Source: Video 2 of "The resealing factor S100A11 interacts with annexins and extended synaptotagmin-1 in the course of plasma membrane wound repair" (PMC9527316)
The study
The authors use a laser to make a small wound in the plasma membrane of single cultured human endothelial cells, and test what the calcium-binding protein S100A11 and its possible partners do in the response to the wound.

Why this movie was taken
It belongs to a set comparing wild-type and S100A11-knockout EA.hy926 cells, wounded with or without extracellular calcium. By file number and caption, this one shows knockout cells (clone 1) in medium with the calcium chelator EGTA; the frames carry no label for genotype or medium, so this is not fully certain. The dye FM4-64, in the medium, cannot cross an intact membrane and fluoresces strongly in lipid membranes. It is shown in a fire colour scale (dark is low, yellow-white is high). Single panel, confocal. White triangle: wound site, at the cell's lateral edge. The 820 nm laser fires at time 0; frames are 1.89 s apart, and the clock (min:s) runs from -00:02 to 03:43. Scale bar probably 10 µm, as in the figures.

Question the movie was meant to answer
After the laser wound, where does FM4-64 signal change in the cell, how much, and over what time?

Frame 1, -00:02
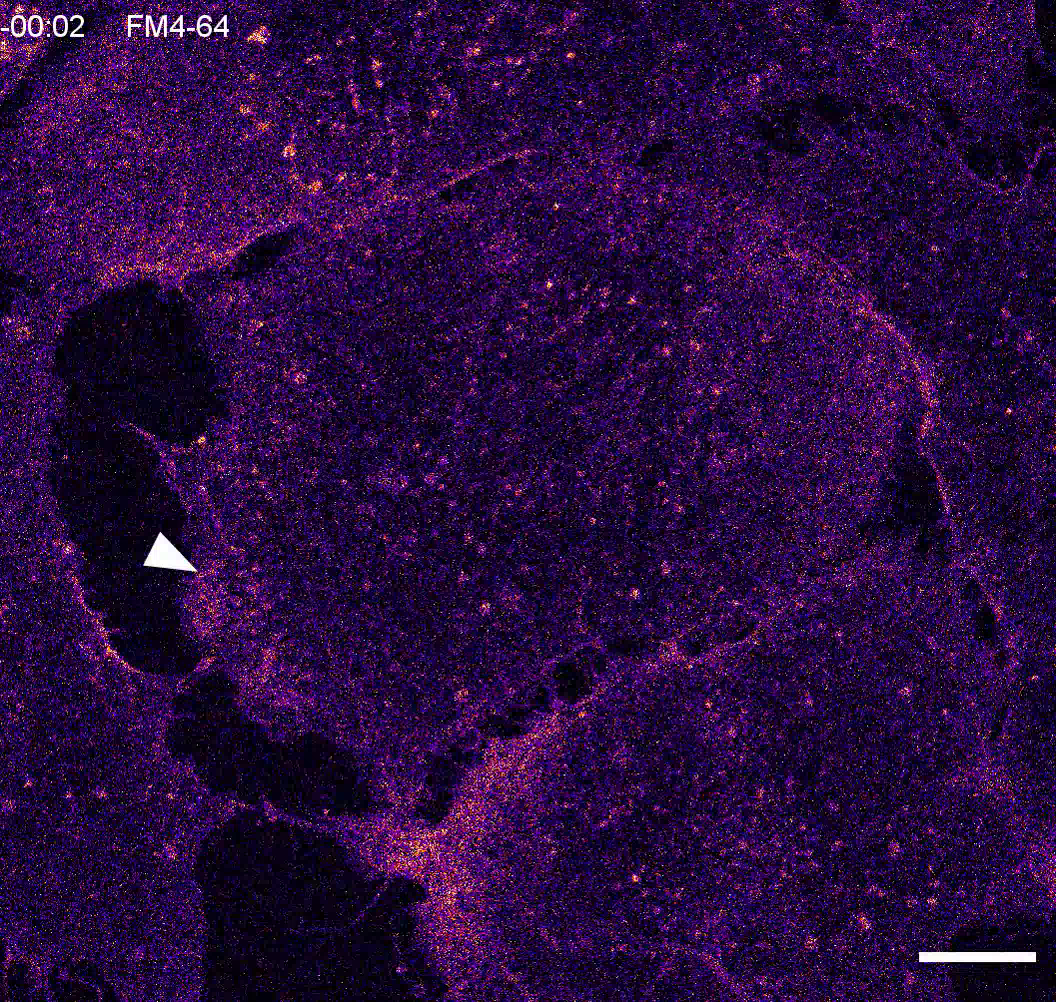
The cell about to be wounded is a flat, spread endothelial cell in a nearly closed sheet, and its plasma membrane is still an intact barrier. FM4-64 from the medium reaches only the outer leaflet, so the cell shows a weak, grainy signal over its whole footprint, probably because the focal plane lies close to the basal membrane. The dye is a little stronger along borders with neighbours, where membranes stand upright, fold or overlap, and in small puncta that are probably endosomes that took up dye with internalised membrane. Cell-free gaps stay dark because the dye barely fluoresces in water.

The laser will hit the free lateral edge facing such a gap. A hole there would let dye reach the ER, nuclear envelope and other internal membranes, so rising internal signal reports an open wound, and a plateau can suggest resealing, unless those membranes simply saturate. In many cells, inflowing calcium drives repair by recruiting annexins and S100 proteins such as S100A11, triggering exocytosis and remodelling cortical actin. If this is the knockout in EGTA, the cell lacks both S100A11 and the calcium influx. The slightly stronger signal at the target edge precedes the pulse, so it is baseline membrane, perhaps ruffled or folded, and not injury.

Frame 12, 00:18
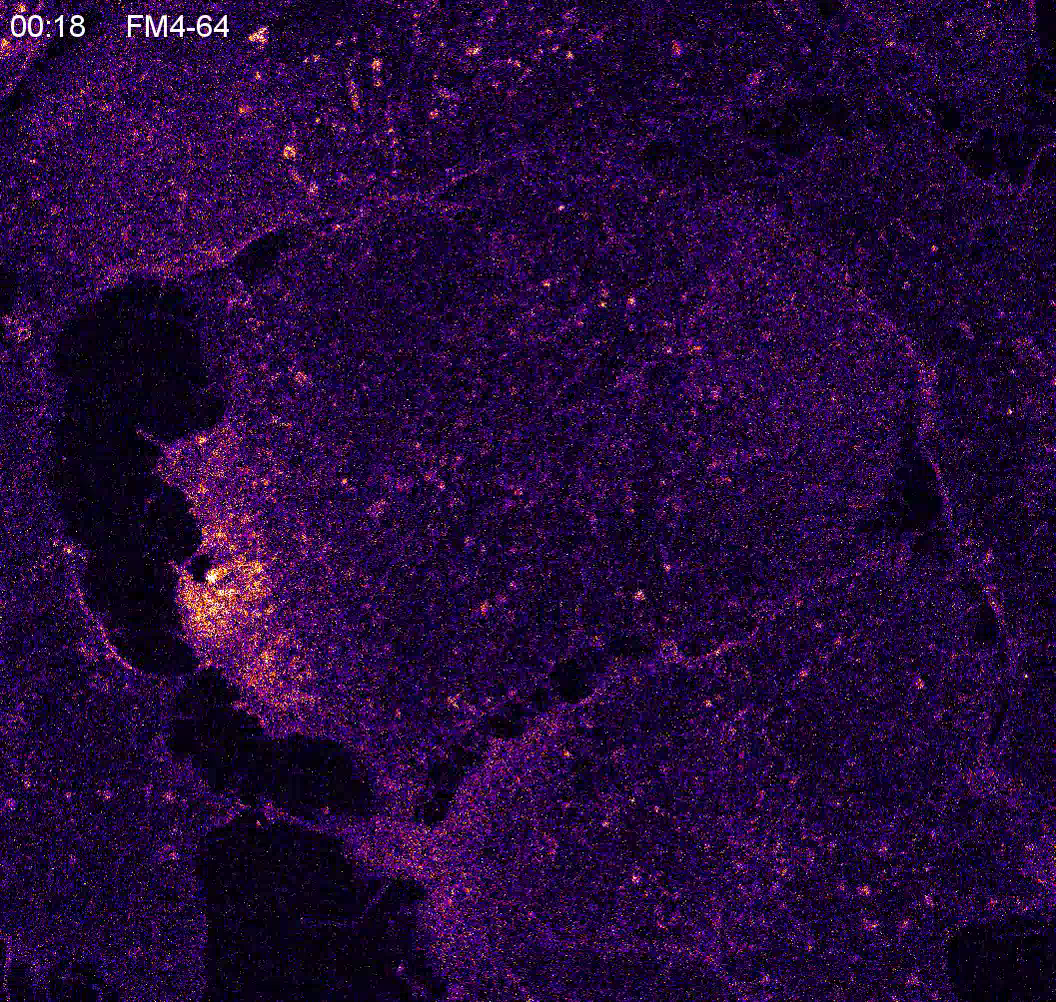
The membrane has been breached at the free edge, and FM4-64 is entering the cytoplasm and partitioning into internal membranes. By 1 s, a dark hole about 2 µm wide has appeared, with an intensely stained spot on its inner rim, probably disrupted or piled-up membrane. Staining beside the wound rises steeply until about 9 s, then levels off there while the stained zone keeps extending, more than 10 µm along the edge in both directions but less toward the cell centre. Membranes near the hole probably capture dye first and slow its advance, and the peripheral ER could carry it onward.

The still-expanding zone suggests the wound remains permeable at 18 s, although dye already inside could also be redistributing. Exocytosis might add surface membrane, but entry explains this broad, graded spread better. The hole persists and the edge just above it has drawn back slightly, so closure is not evident. Neighbours gain no signal, so the leak is confined to the wounded cell.

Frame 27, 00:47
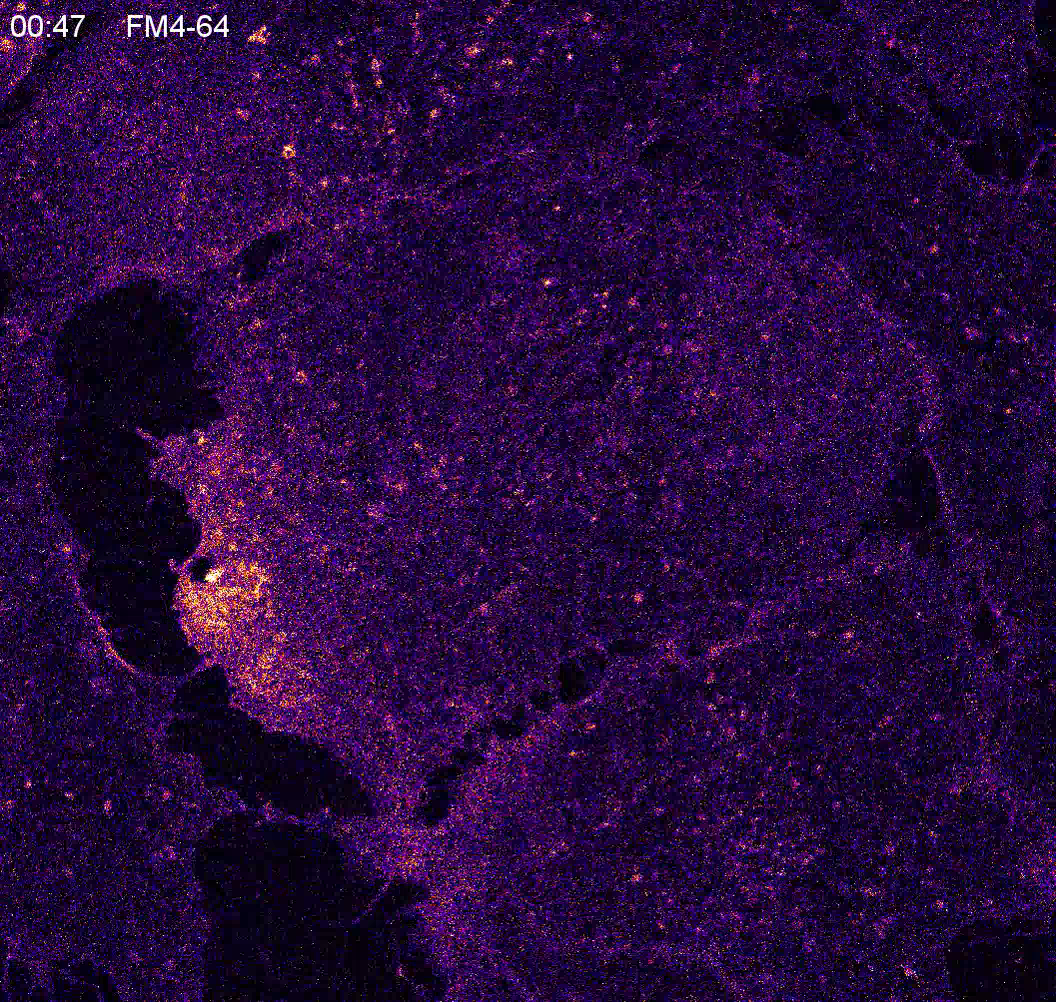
The wounded cell is now passing FM4-64 inward. Membranes beside the wound stay close to the level they had at 18 s, so that zone has nearly stopped gaining, but a faint rise spreads across the cell as a graded front. It is detectable about 15 µm inside the wound by 15 s and 35 to 40 µm by 00:47, roughly half a micrometre per second, while the far side is still at baseline. The weaker staining along the free edge also fills in on both sides. Neighbours do not brighten, so the gain belongs to the wounded cell, and no stained nuclear envelope stands out.

Free diffusion of a small molecule would cross this distance faster, so internal membranes, probably including the ER, seem to bind the dye and slow it. The near-plateau at the wound could mean that the hole has narrowed or that these membranes are approaching local equilibrium with entering dye. In calcium-containing medium, endothelial cells (HUVEC) reseal similar laser wounds within about 30 s (PMC10161044); here dye is still spreading after that time.

The dark hole and bright rim spot barely change, so the cell is neither visibly contracting the wound nor shedding the damaged material. The hole alone is weak evidence of an open wound, because resealed membrane could line it.

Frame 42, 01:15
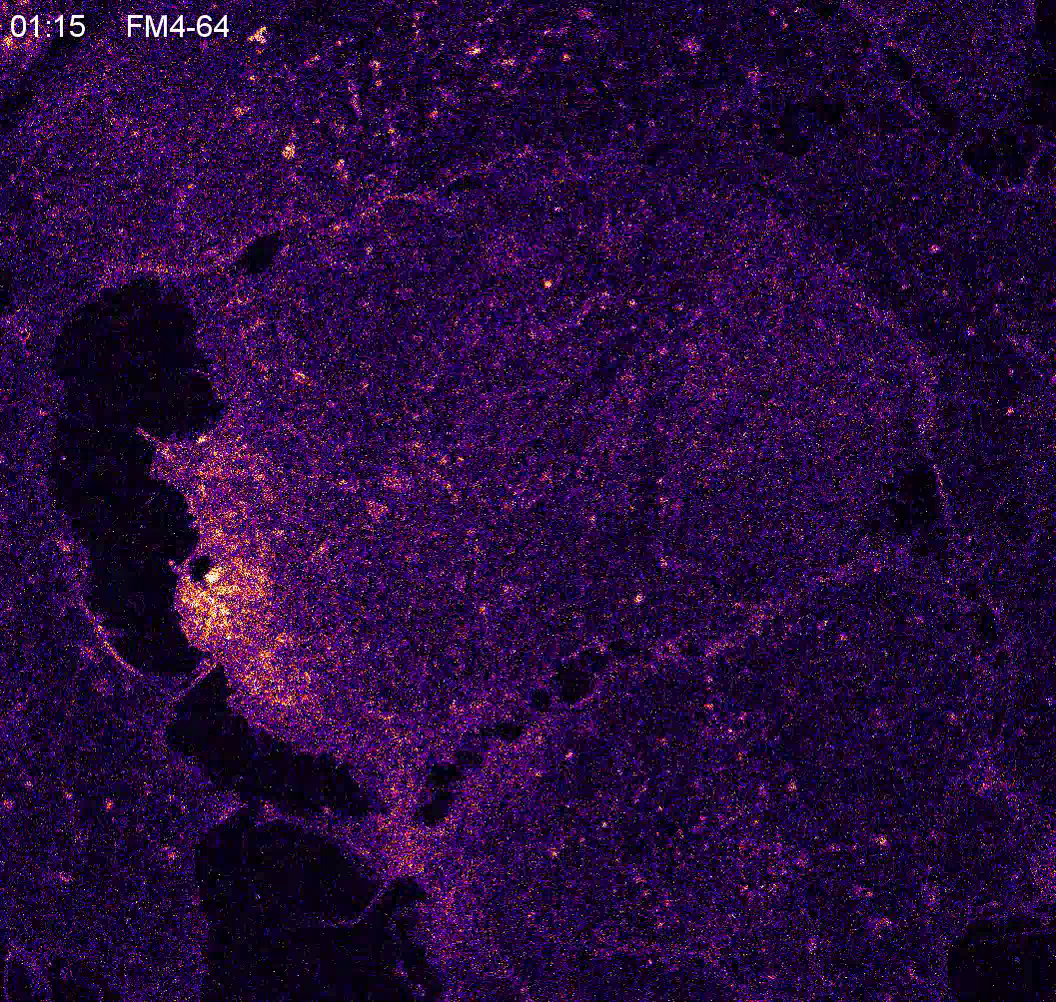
FM4-64 keeps moving through the wounded cell. Since 00:47 the dye front has advanced from 35 to 40 µm inside the wound to about 45 to 50 µm, so most of the cell now stains slightly above its starting level and only the far margin lags. The interior gain is small, about a tenth in this half-minute, but the neighbours stay flat, so it is not a focus or illumination change.

Membranes beside the wound also brighten a little, so they had not fully saturated. That matters for the source of the dye: if the interior were filled only from dye already captured at the wound, the wound zone should dim as the rest brightens. Both rise together, which favours a continuing small leak with internal membranes taking up dye as it travels. Dye that entered early but had not yet bound membrane could add to the rise.

The hole and its rim spot persist without visible contraction or shedding of the damaged edge, as expected if calcium-triggered repair is not running.

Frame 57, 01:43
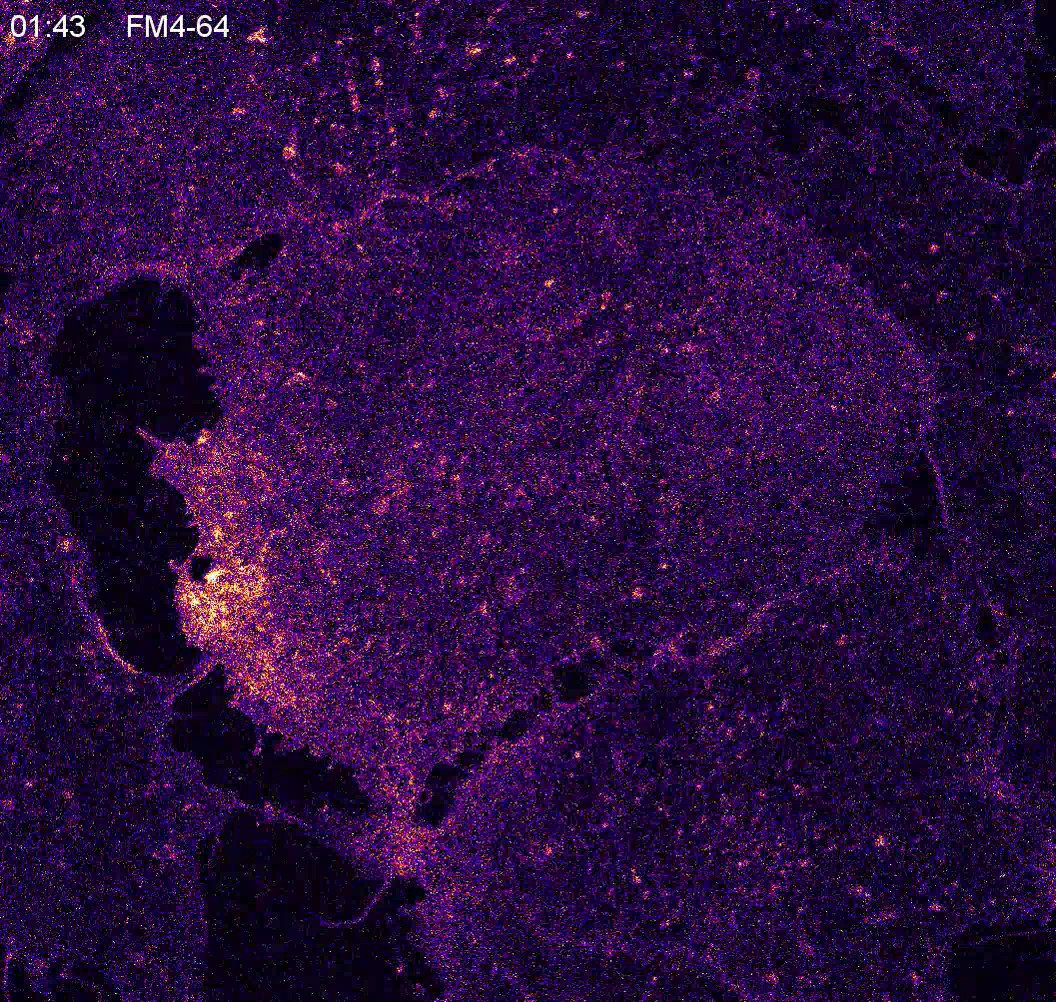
The dye front now reaches the far side of the wounded cell, 50 to 60 µm from the wound, so FM4-64 is rising through the whole footprint. The interior gains about another tenth over this half-minute, and the boundary with the flat, unstained neighbours begins to stand out. The wound zone remains much the brightest, and its membranes still gain slightly rather than losing dye to the interior.

This looks like steady, slow loading of internal membranes from a persisting leak, with the gradient maintained because membranes near the hole bind dye first. Redistribution of trapped dye alone fits less well, since nothing near the wound dims. There is no step toward sealing in the kinetics, and no bulk removal of stained membrane by shedding.

The hole and rim spot stay in place, and the free edge neither retracts further nor contracts around them, so the damaged cortex looks mechanically stable although the cell is probably still permeable.

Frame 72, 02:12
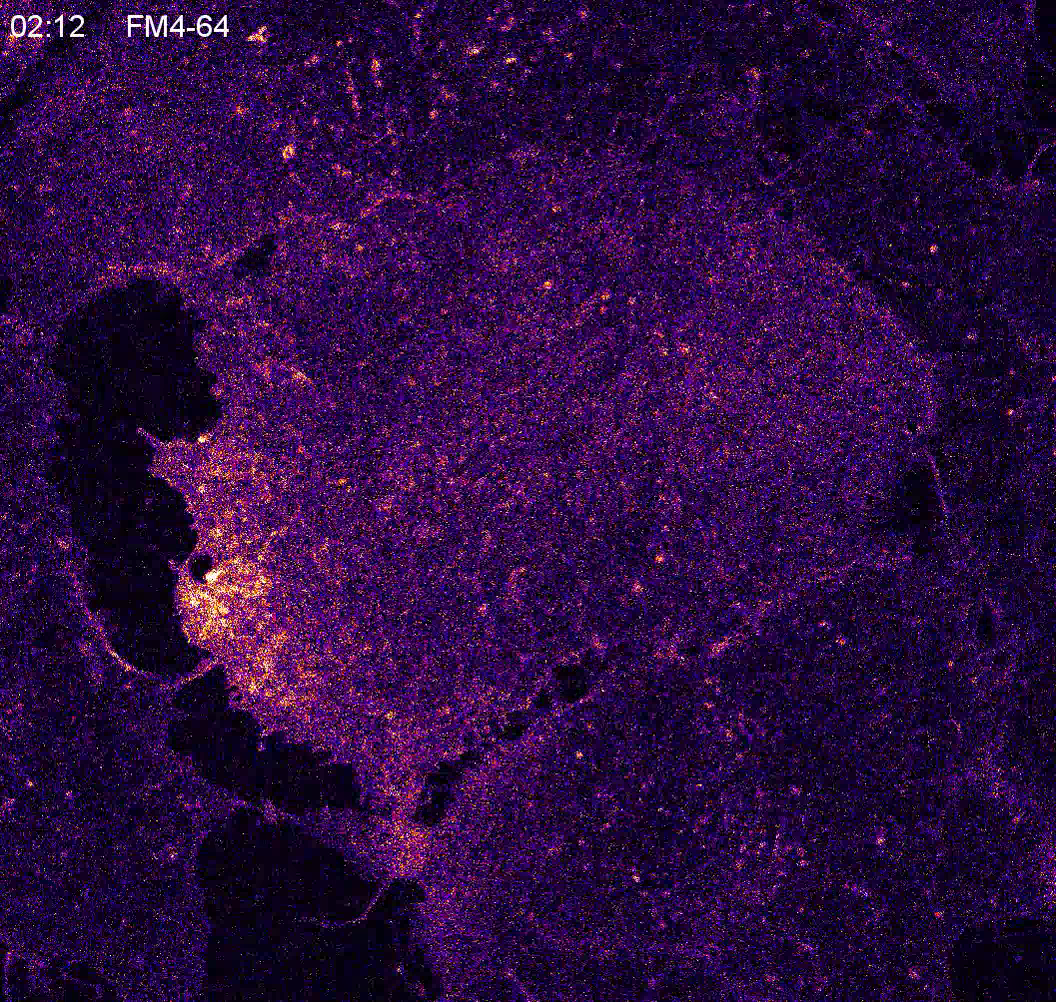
The whole wounded cell is visibly brighter than its neighbours, so FM4-64 now labels internal membranes from the wound to the far border. Interior signal again rises by about a tenth in this half-minute, the far side gains at least as much, and the increase stops sharply at the cell's margins. The neighbours' lack of gain rules out general dye uptake by endocytosis or a focus change as the main cause.

The cell is therefore not in a steady state. Wound-edge membranes have only a slow gain left, but the interior keeps loading without slowing, which fits a hole that is still leaking. No stained nuclear envelope stands out, perhaps because the focal plane lies near the basal membrane.

The hole and rim spot have not moved. Elsewhere the cell's margin still remodels: small gaps along its borders with neighbours change outline, and some narrow. The cell is therefore not globally immobilised, and the lack of closure movement is local to the wound. Missing calcium influx, with or without loss of S100A11, could explain that.

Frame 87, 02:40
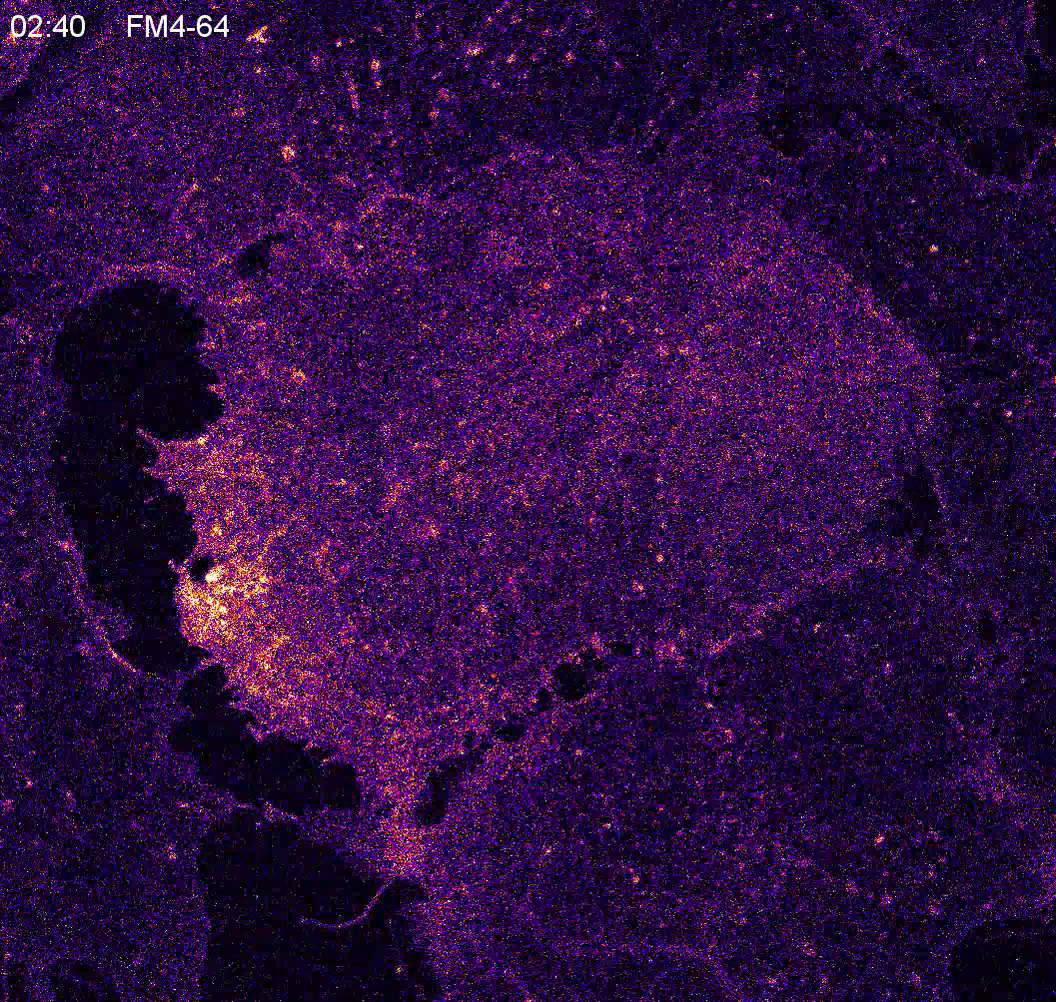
FM4-64 continues to load the wounded cell at an undiminished rate. The interior and far side each gain about another tenth, so the cell's general membrane signal is now more than half again above its starting level, while the neighbours remain flat. The wound zone brightens only slightly. Continued gain everywhere, without loss at the wound, again favours persistent entry over redistribution.

Many puncta deeper in the cell keep nearly the same positions through this half-minute, so those that can be followed are not being carried toward the wound. If they are endosomes, they are probably tethered or confined near the basal membrane. That fits a cell without calcium influx: in endothelial cells, early endosomes near a wound undergo calcium-triggered exocytosis, and their marker did not relocate after wounding in EGTA (PMC10161044). Smaller or unstained vesicles could still move unseen.

The dark hole and rim spot persist without visible closure. The wounded cell's edge along the gap below the wound has become finely serrated with short spikes. The neighbour across the large gap has pushed out a small, faint protrusion, probably a lamella, which stays well short of the wound and looks like ordinary edge remodelling.

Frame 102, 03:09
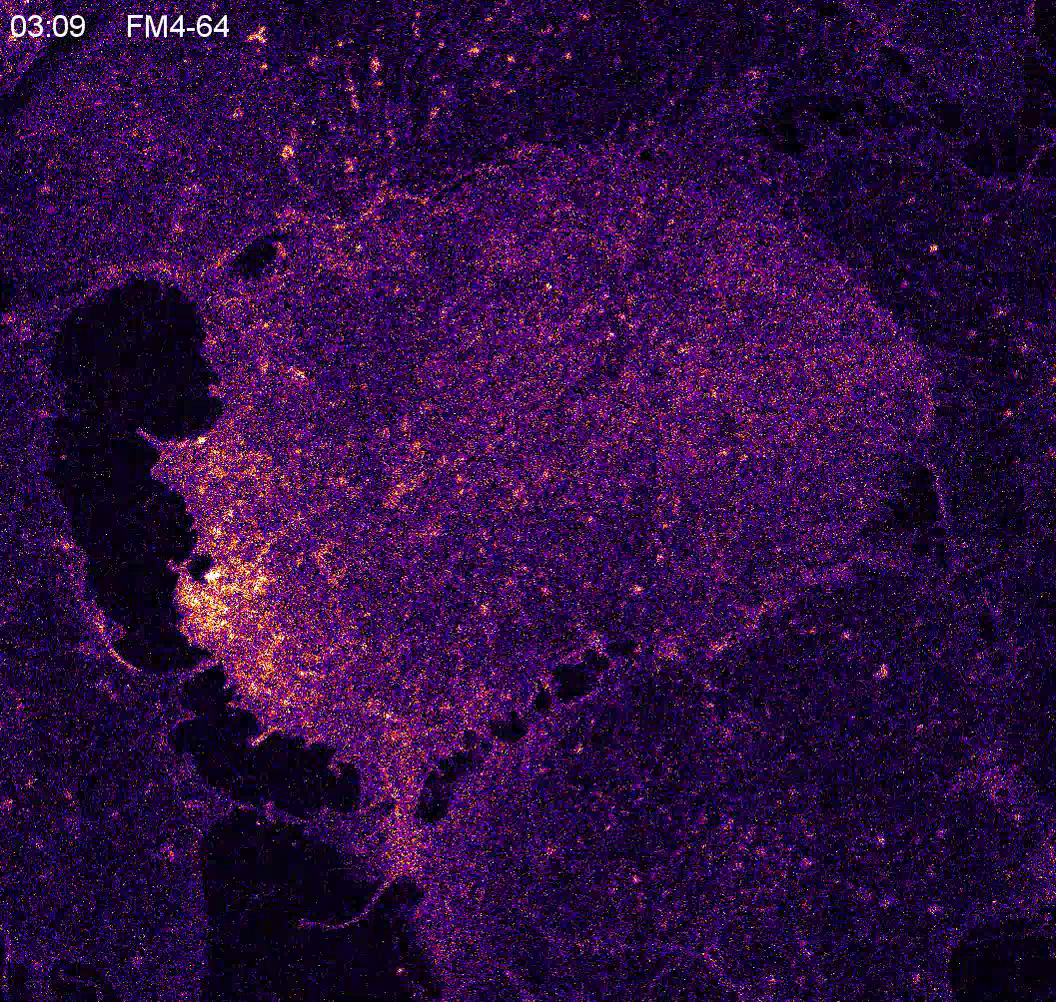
The wounded cell is still taking up FM4-64: its interior has reached about twice the level of its flat neighbours, and the far side is rising at least as fast as the centre. The staining ends sharply at the cell's borders, so the dye stays within the injured cell and does not pass to its neighbours. Membranes beside the hole gain only slightly, and the hole and rim spot persist. A leak that is small but has not closed explains this best.

The cell's contacts stay in place. A thin dark line shows along a short part of the border with the upper neighbour, and the small gap nearby widens slightly, but the patches at the far upper corner only fluctuate. These are small, local changes of the kind that lamellar remodelling produces, and they do not show cells parting. The edge below the wound keeps its short spikes, with no clear net retraction. The neighbour's faint protrusion into the large gap has largely withdrawn, so it was transient.

